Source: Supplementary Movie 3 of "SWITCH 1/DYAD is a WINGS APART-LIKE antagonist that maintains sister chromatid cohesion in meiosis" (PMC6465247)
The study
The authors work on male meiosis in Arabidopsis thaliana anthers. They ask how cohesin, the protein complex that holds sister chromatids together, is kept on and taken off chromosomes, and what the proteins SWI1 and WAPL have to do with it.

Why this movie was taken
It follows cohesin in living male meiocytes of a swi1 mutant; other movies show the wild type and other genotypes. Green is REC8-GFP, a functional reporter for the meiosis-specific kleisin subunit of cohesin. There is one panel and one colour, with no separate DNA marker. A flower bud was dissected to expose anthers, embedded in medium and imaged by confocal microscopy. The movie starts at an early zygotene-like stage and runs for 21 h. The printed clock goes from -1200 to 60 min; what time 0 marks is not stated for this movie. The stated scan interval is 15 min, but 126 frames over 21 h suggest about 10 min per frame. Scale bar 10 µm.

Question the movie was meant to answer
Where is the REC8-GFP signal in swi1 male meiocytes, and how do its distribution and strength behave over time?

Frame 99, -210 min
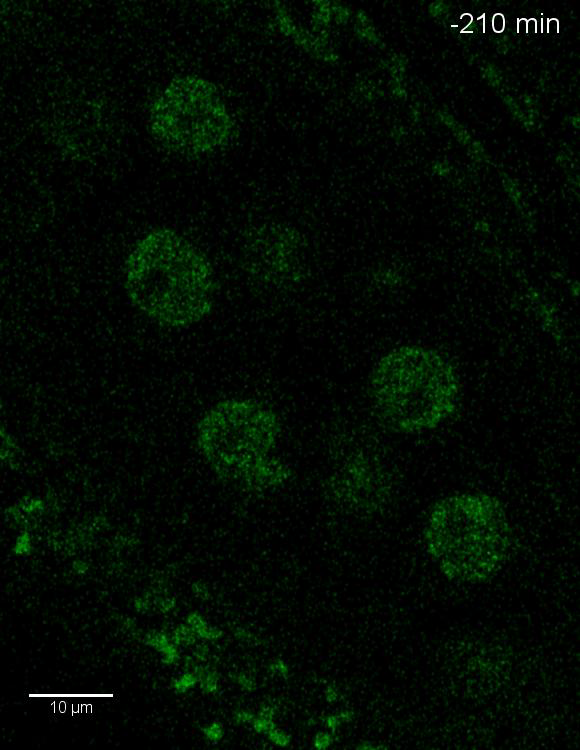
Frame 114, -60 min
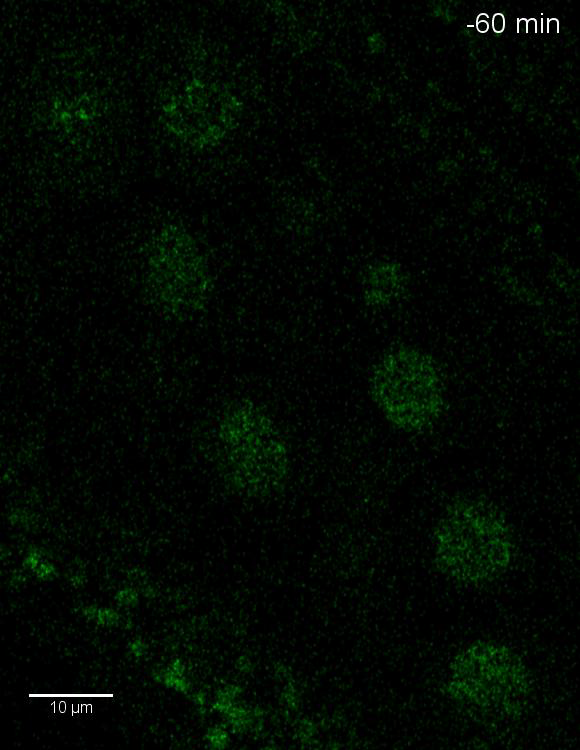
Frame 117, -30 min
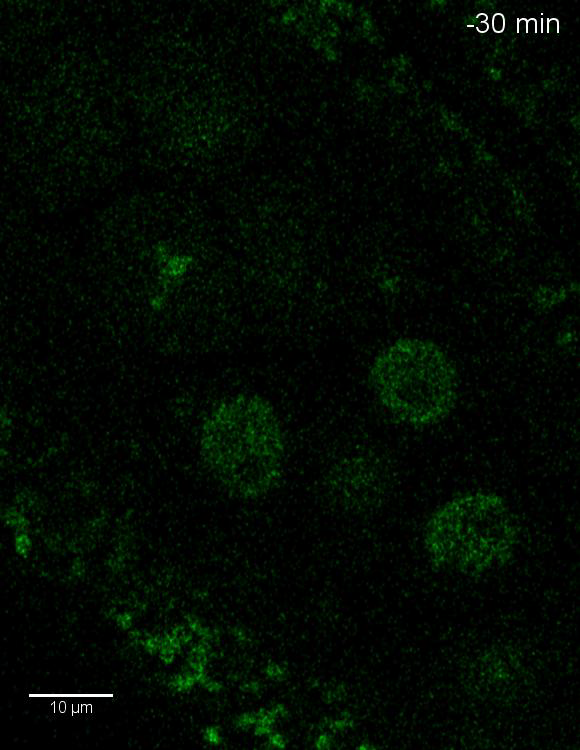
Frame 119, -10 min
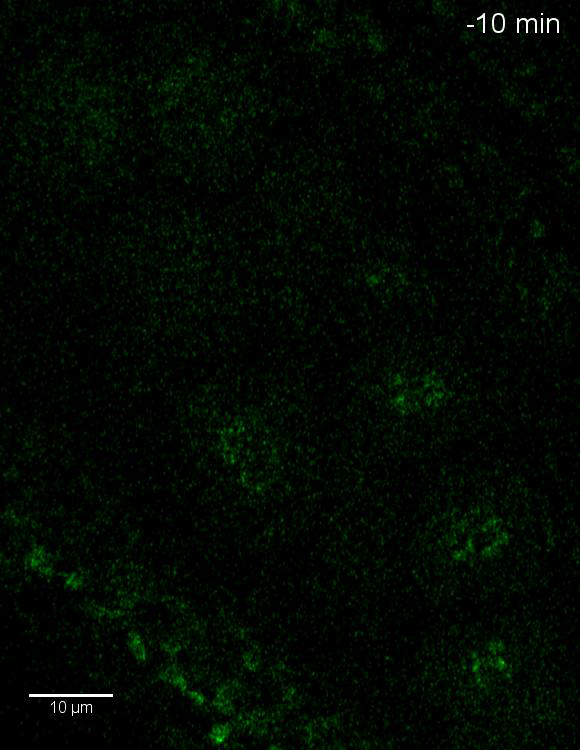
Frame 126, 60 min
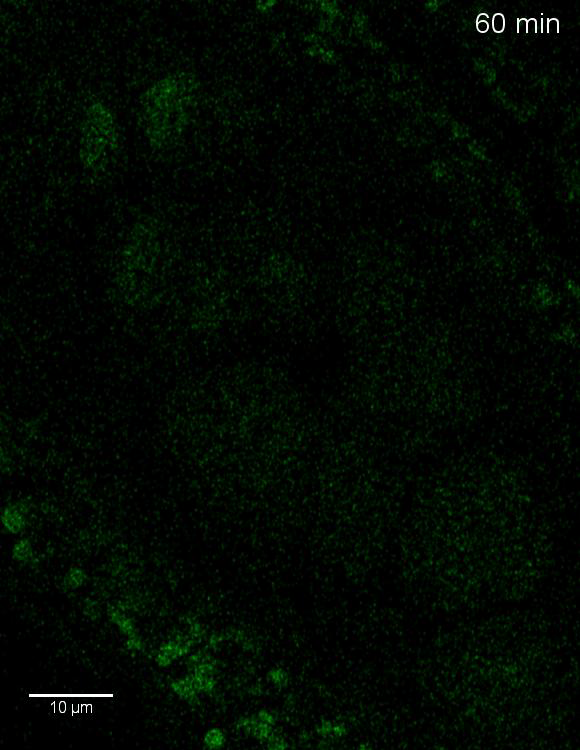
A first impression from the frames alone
Residual REC8 gathers into compact plate-like bars although cohesion should be defective. Seen: the upper left cell goes from a clump at -30 to a bar about 10 µm long and 2 µm wide at -20 min. The left-central cell shows a similar bar at 20 min, oriented differently. Established: swi1 meiocytes are reported to lose sister cohesion prematurely, so poor alignment and scattered chromatids would be expected. Inference: enough cohesion, perhaps centromeric, may survive for biorientation, or chromosomes may collect at the spindle midzone without true biorientation. The bar may also show only the REC8-positive subset of chromosomes while others are scattered unseen.

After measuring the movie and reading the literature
Leftover cohesin forms thin bars without SWI1
In two of at least seven plant meiotic cells lacking the cohesion protector SWI1, the REC8 cohesin left after the nucleus opens forms a thin bar about 8 to 10 µm long, and in one of those two cells a pair of separate masses later appears on either side of where the bar lay.

SWI1 protects meiotic cohesin from removal by WAPL. Without it, Arabidopsis chromosomes appear as about twenty separate rods by diakinesis (Fig 5c), so an orderly first-division plate is not an obvious expectation. This movie has no DNA or spindle marker, so alignment, biorientation and residual cohesion cannot be tested directly.

What is seen is a thin REC8-GFP bar in 2 of at least 7 meiocytes. In the first, a filled nucleus at frame 115 gives way to a clump at 117 and a bar at 118, 10.2 by 2.1 µm by moments and 8.1 by 1.7-1.9 µm at half maximum. In the second, the nucleus at 118 is followed by foci, a cluster and, at 122, a bar of about 8 by 2 µm, gone ten minutes later. Both stand about nine robust standard deviations above the field. Each is a clean bar in a single frame.

Focus is the main hazard. Tapetum texture shows that 117 and 118 match, as do 122 and 123, and 118 with 122 and 124-126 (r 0.6-0.7). The first cell's clump-to-bar step and both losses are therefore real. The second cell's foci-to-bar sequence mixes planes (r 0.2-0.5) and does not prove gathering.

The strongest evidence comes from one cell. At 124-126 two masses lie 9.5 µm apart on an axis 95 degrees from the first bar, with their midpoint 0.8 µm from its centre. That is the geometry of a plate that divided. The second cell shows no such masses by the end, 40 min after its bar (the first took about 60), and the wild-type movies, which run 30-60 min past time 0, show no clear pairs as a control.

I conclude that these two bars are probably edge-on first-division plates (about 75%). The cause is untested: lone chromatids could gather there too, and unlabelled ones could lie elsewhere. At least five other cells showed no clear bar.

The bars resemble plates in the triple mutant (8.9-10.4 µm, three cells) and exceed the 2-5 µm signals of wild type and wapl1 wapl2, but planes and settings were not matched and wild-type signal is faint.

The paper covers this in part. Fig 5a shows faint scattered foci at swi1 metaphase I rather than a bar, and in review the authors agreed that some REC8 is loaded in swi1. I found no description of the bar in the passages and figures opened. Plates without bivalents are known: ten univalents align in MiMe plants, which lack REC8. What remains is a modest new case, and older swi1 spread papers that I could not open may already contain it.

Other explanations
1. Edge or cut through an irregular clump: about 13%. For: A is a clump at 117, and planes change, including between B's 121 and 122 (r 0.5). Against: 117-118 are matched (r 0.7), and in A the later masses straddle the bar perpendicularly.
2. Bar contains only a REC8-positive subset while other chromosomes are scattered unseen: about 35%, compatible with the main reading. For: no DNA marker; Fig 5a shows isolated foci; other cells show scattered foci. Against, weakly: bar length (7.6-10.2 µm) is like the triple-mutant plates (8.9-10.4 µm).
3. Passive collection at a midzone, or a non-chromosomal aggregate: about 10%. Against: the bar precedes the two masses in A. No spindle marker, so not excluded.
4. Noise, autofluorescence or display artefact: about 2%. Against: peaks of about 9 SD or more inside meiocytes, away from the bright tapetum.

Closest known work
Nearest: PMC2685454 (opened). In MiMe (spo11-1 rec8 osd1), ten univalents align on the metaphase plate and sisters separate at anaphase I. Same: a plate without bivalents. Differs: REC8 absent, fixed cells, another genotype. What is left as new: a plate-like REC8 signal seen live in swi1, in 2 cells.
PMC6465247 (source, opened): residual REC8 foci at swi1 metaphase I, no bar described in the passages read.
PMC6559805 (opened): wild-type live REC8-GFP on condensed chromosomes at metaphase I, then centromeric remnants pulled to poles; same reporter, wild type.
PMC3751900 (opened): AtCTF7 RNAi, another Arabidopsis cohesion defect; the passages read do not describe REC8 plates.
Mercier 2001/2003 on swi1 spreads: not opened, known only through the peer review file and a reference list; they may already describe metaphase I alignment in fixed swi1 cells.

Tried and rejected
Whole-cell intensity before and after envelope breakdown as a bound-fraction estimate: rejected, focal plane changes. A's absence at 119-120 as anaphase: rejected, unmatched plane. B's foci-to-bar sequence as proof of congression: rejected as proof, planes mixed. Masses in the two topmost cells at 122-126: real, but no bar was seen there first and only one mass per cell is clear, so not used. Search for paired masses in B: none by 126. Automatic fits fragment some shapes (A at 117, B at 121: 4.9 x 2.4 µm), so half-maximum profiles are given too.

